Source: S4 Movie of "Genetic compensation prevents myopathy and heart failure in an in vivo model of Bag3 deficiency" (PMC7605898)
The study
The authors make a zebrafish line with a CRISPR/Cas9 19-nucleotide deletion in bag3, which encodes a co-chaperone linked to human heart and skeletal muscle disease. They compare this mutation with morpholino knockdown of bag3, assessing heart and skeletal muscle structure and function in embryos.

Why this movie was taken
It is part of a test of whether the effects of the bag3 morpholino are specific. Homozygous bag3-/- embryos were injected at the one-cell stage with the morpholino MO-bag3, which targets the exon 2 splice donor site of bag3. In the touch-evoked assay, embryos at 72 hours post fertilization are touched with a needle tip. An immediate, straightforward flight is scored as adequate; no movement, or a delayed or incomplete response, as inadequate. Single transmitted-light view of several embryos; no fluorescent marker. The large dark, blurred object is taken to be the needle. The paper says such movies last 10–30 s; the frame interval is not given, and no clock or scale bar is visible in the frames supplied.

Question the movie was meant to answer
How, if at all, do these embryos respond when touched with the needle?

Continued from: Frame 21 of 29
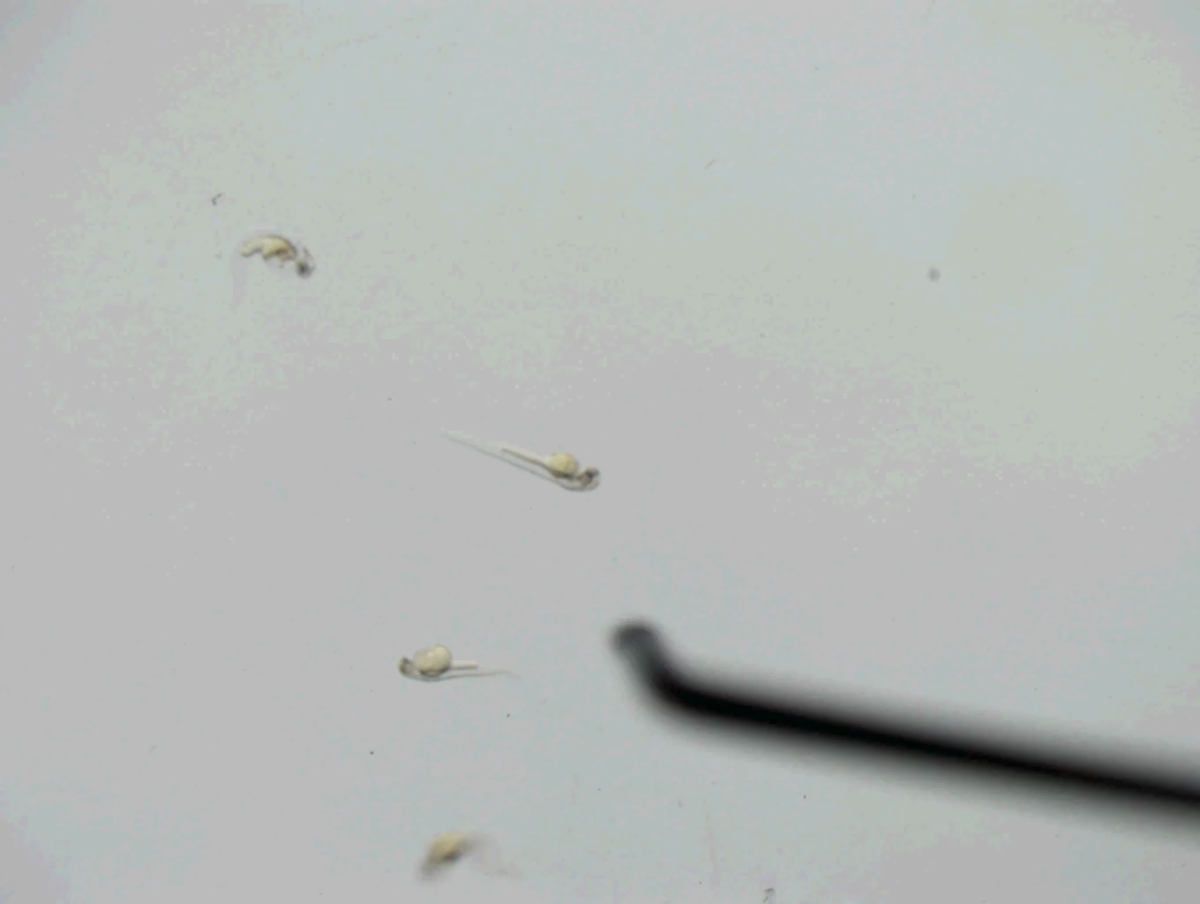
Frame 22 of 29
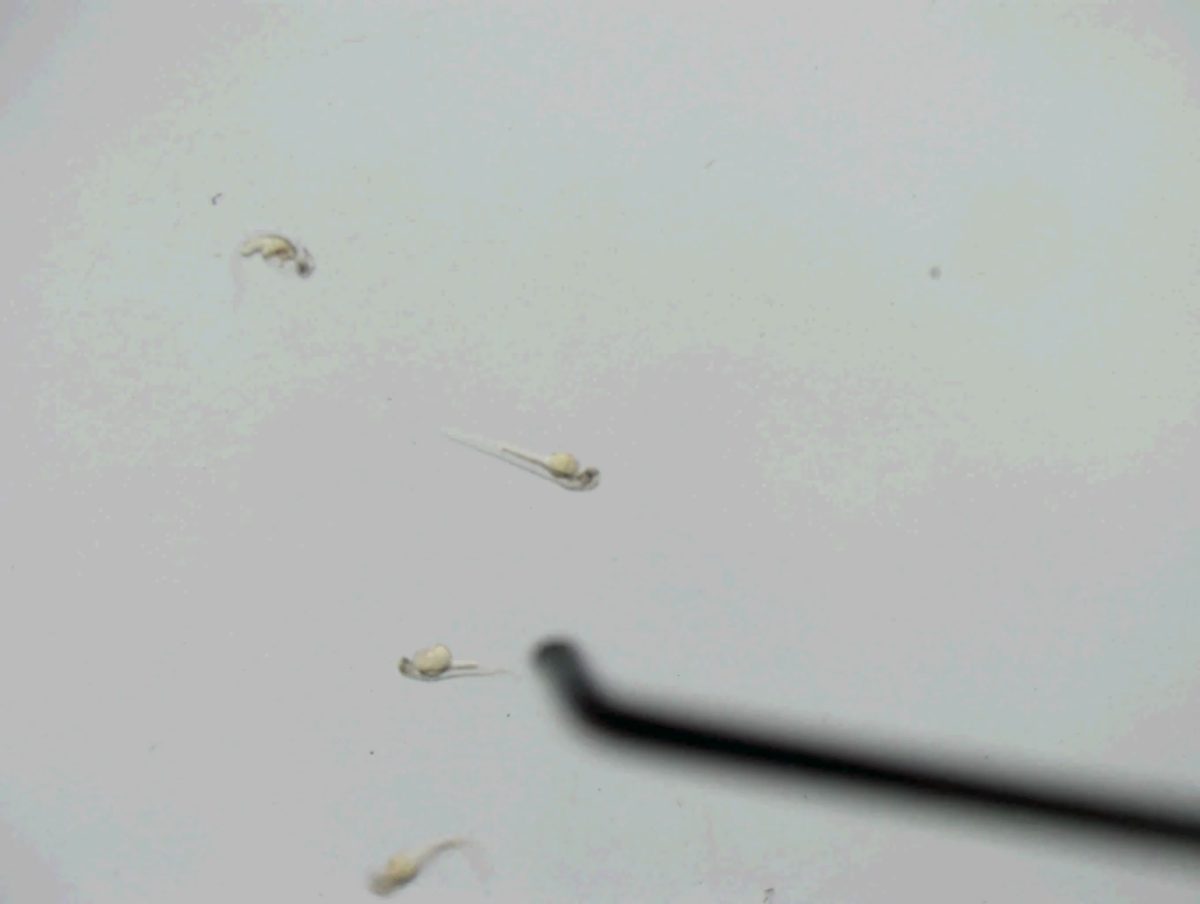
The escaping embryo is still swimming, so its spinal circuits are probably still driving alternate contractions of left and right trunk muscle. It advances head first by just under a third of a body length, slightly more than in the last step and on the same course, so the bout continues at a lower pace and has not stopped. The tail is strongly bent: its near part extends back from the yolk, and its thin, transparent far part curls round to the same side as one frame earlier. That is the shape of a body actively bent by muscle on one side and not of a fish gliding straight, although one side alone cannot show alternation.

This sustained, directed travel still supports an adequate score for this injected bag3-/- embryo.

The needle now approaches the tail of a second embryo, leaving a small visible gap. That fish's head and yolk stay put, and the slight change at its tail tip is too small to call a response. Its escape circuit has probably not yet been tested.

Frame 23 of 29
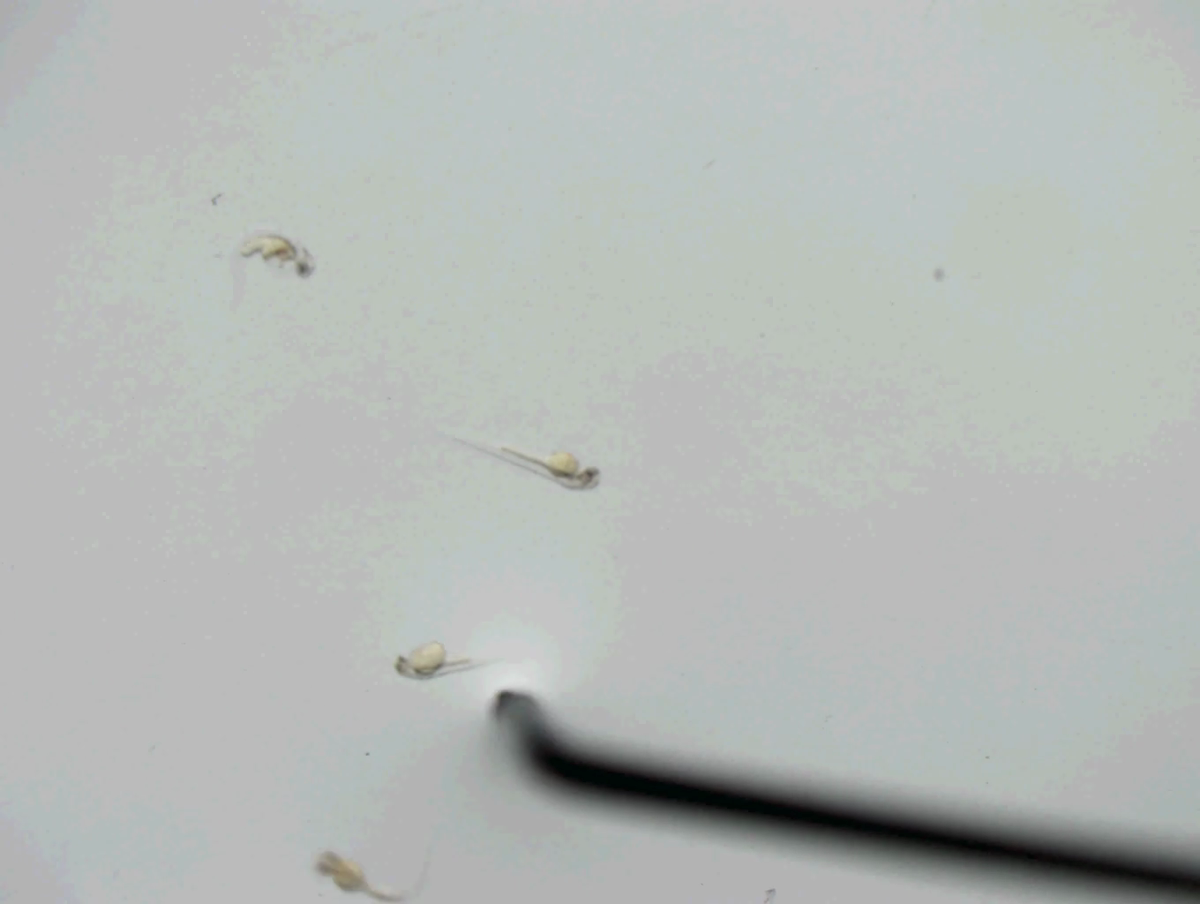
The escaping embryo is still swimming under its own power, and its motor drive now clearly reaches trunk muscle on both sides of the body. It moves just under a third of a body length. The tail, which curled one way behind the yolk, now hooks the opposite way, and the head has swung through more than 60 degrees, while the path of the yolk bends by only about 25 degrees. Head and tail swinging in this way around a steadier course fits left-right alternation of the swimming beat more than a simple turn, although many beats may fall between frames and a modest change of course is also present. It does not undo the directed flight already scored as probably adequate.

The second embryo launches no escape as the needle meets the water beside its tail, shown by the bright curved-surface patch. Its image shifts slightly, more at the tail than at the head, but dish specks near it shift at the same moment, so this is mostly refraction. There is no strong bend. Contact remains unproven, so it is too early to score. The other two stay at rest.

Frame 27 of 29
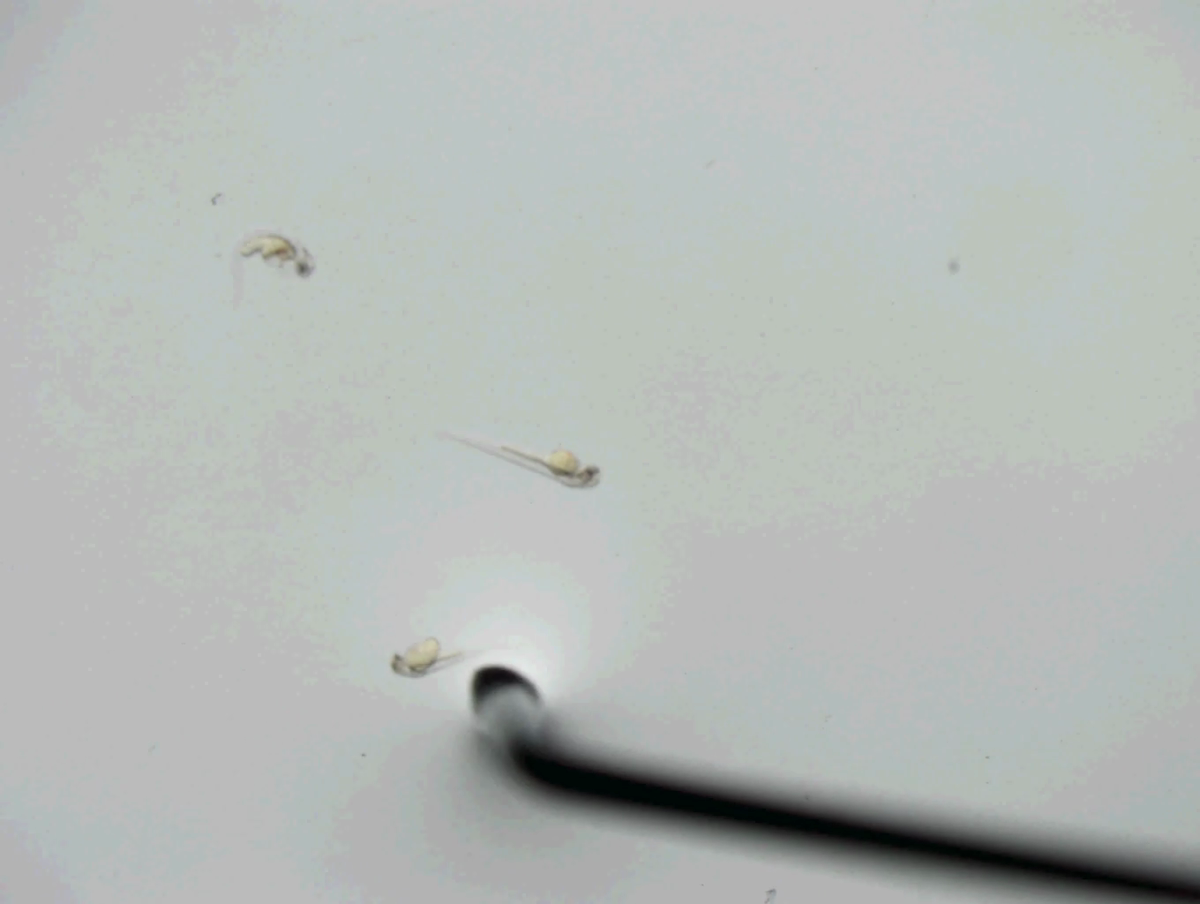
The escaping embryo keeps beating its tail until it leaves the field, so left and right trunk muscle are still contracting in turn. In the next frame its tail bend has reversed again and its head has swung back to about its previous heading, after another step of just under a third of a body length. One frame later only the edge of the body and an upturned tail remain in view, bent the other way once more. These repeated reversals make alternating contraction a firmer reading than a turn, and the lower pace no longer appears to fall. The muscle thus powered the bout for as long as it could be followed, supporting the probable adequate score; where the bout ends is unknown.

The second embryo still launches no escape, although the needle pushes deeper into the water beside its tail. Its image shifts and tilts slightly, but dish specks nearby shift almost as far and the trunk shows no strong one-sided bend, so curved-surface refraction explains most of it. The same surface hides the tail end, so a small tail movement could be missed. The first fish also stayed put beside the immersed needle before it fled, so touch-sensitive endings here may not yet have reached threshold. If the skin is already being pressed, the response is delayed, but stillness cannot locate the fault. The other two, untouched, stay at rest.

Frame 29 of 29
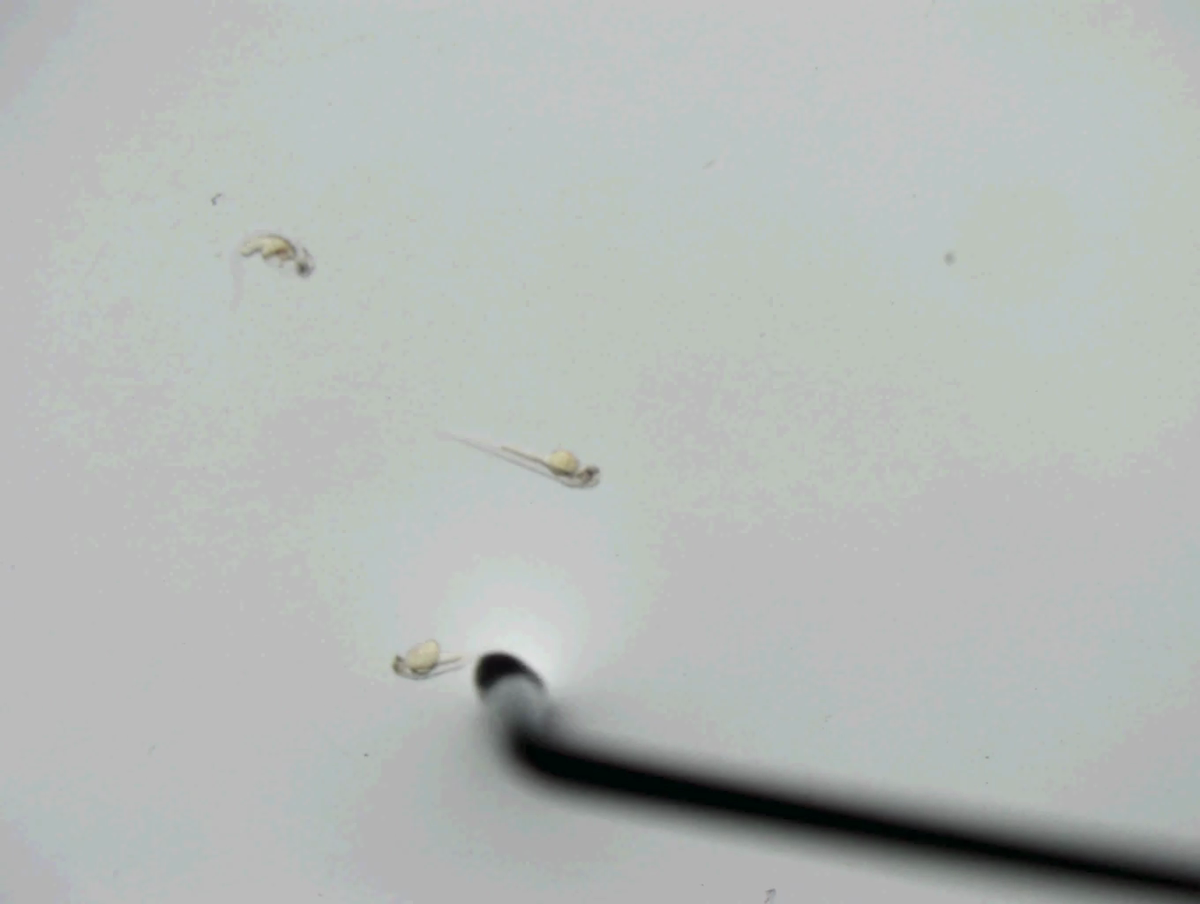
The second embryo still launches no escape when the movie ends, so its touch response remains unresolved. As the needle shifts slightly alongside its tail, the fish's image slides back a little toward its original place, together with specks on the dish, so this is a change in refraction and not a response. There is no strong trunk bend or change of place. The visible part of the tail stops short of the needle, but its end is probably lost in the curved water surface, so contact is still unproven. The first fish also stayed still beside the immersed needle before fleeing, so this stillness may only mean that the touch-sensitive endings have not reached threshold; a sensory, neural or muscle fault is possible but not shown.

Across the movie, one injected bag3-/- embryo made a sustained escape, probably adequate, so MO-bag3 did not abolish touch-evoked swimming in that fish. That agrees with the morpholino adding little on the mutant background, but one clear responder, with two embryos never touched and no control in view, cannot establish specificity.

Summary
Touch-sensitive neurons in zebrafish skin excite hindbrain and spinal circuits, which make trunk muscle contract on alternate sides and drive the fish away. Bag3 helps maintain that muscle. There is no clock, so times are frame numbers.

In frames 1–13 all four embryos rest. The nearest seems to drift slightly as the needle enters the water beside its tail, but fixed specks on the dish shift with it, so this is mostly refraction. Between frames 14 and 15, after its tail is seen running up to the needle, the fish flees. It turns strongly (frames 15–17), then swims about half to two-thirds of a body length per frame until frame 20 and about a quarter to a third after that, roughly 4.7 body lengths in all by frame 24 and without visible further touch. Its spinal circuits therefore probably sustain the rhythm. Its tail bend reverses at frames 23, 24 and 25 as it leaves the field. The second embryo, approached from frame 22, shows only optical shifts through frame 29, with contact unproven. The other two are never touched and stay still.

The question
The movie answers partly. One injected bag3-/- embryo flees promptly after probable tail contact (frames 14–15) and swims on until it leaves the field (frame 25). I would score it adequate, although its path opens with a turn and contact is inferred. The second embryo shows no flight (frames 23–29), but its hidden tail tip and the end of the movie leave it unscored. The other two were not tested. MO-bag3 therefore did not abolish escape in one fish lacking normal bag3. In the paper's companion movie of bag3+/+ and bag3+/- embryos given the same morpholino, prodded fish are mostly just pushed aside, and the one that swims stops within about two body lengths. That contrast agrees with a specific morpholino effect, but one responder cannot establish specificity or a response rate.

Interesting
1. The first fish stays still beside an immersed needle, then flees once its tail appears to meet it. Firm skin contact may be the effective trigger, with water flow too weak. Moderate confidence, because contact is hidden. Calibrated filaments and water jets, filmed from the side at high speed with wild-type siblings, would test this.

2. Trunk muscle powers a long bout with repeated reversals of tail bend in a bag3-/- fish. Other zebrafish bag3 frameshift mutants also show no evident embryonic defect, but develop heart disease as adults (PMC6826022). Compensation by a related co-chaperone is one explanation: captions of the companion movies report that bag3-/- embryos lose their flight response after knockdown of bag2 or of upf1, a factor in decay of faulty mRNA, while bag3+/+ and bag3+/- embryos given these morpholinos respond. Decay of the mutant mRNA might thus raise bag2. That this fish swims is certain; the mechanism is not tested in this movie. Measuring bag2 mRNA and Bag2 and Bag3 protein in mutants, with and without MO-upf1, would help.

3. One untouched embryo is bent with a misshapen yolk, while its companions look straighter. This could be injection toxicity, variable development or a mutant effect. The abnormal shape is fairly certain, its cause unknown. Blind scoring of uninjected and control-morpholino bag3-/- siblings would separate these.

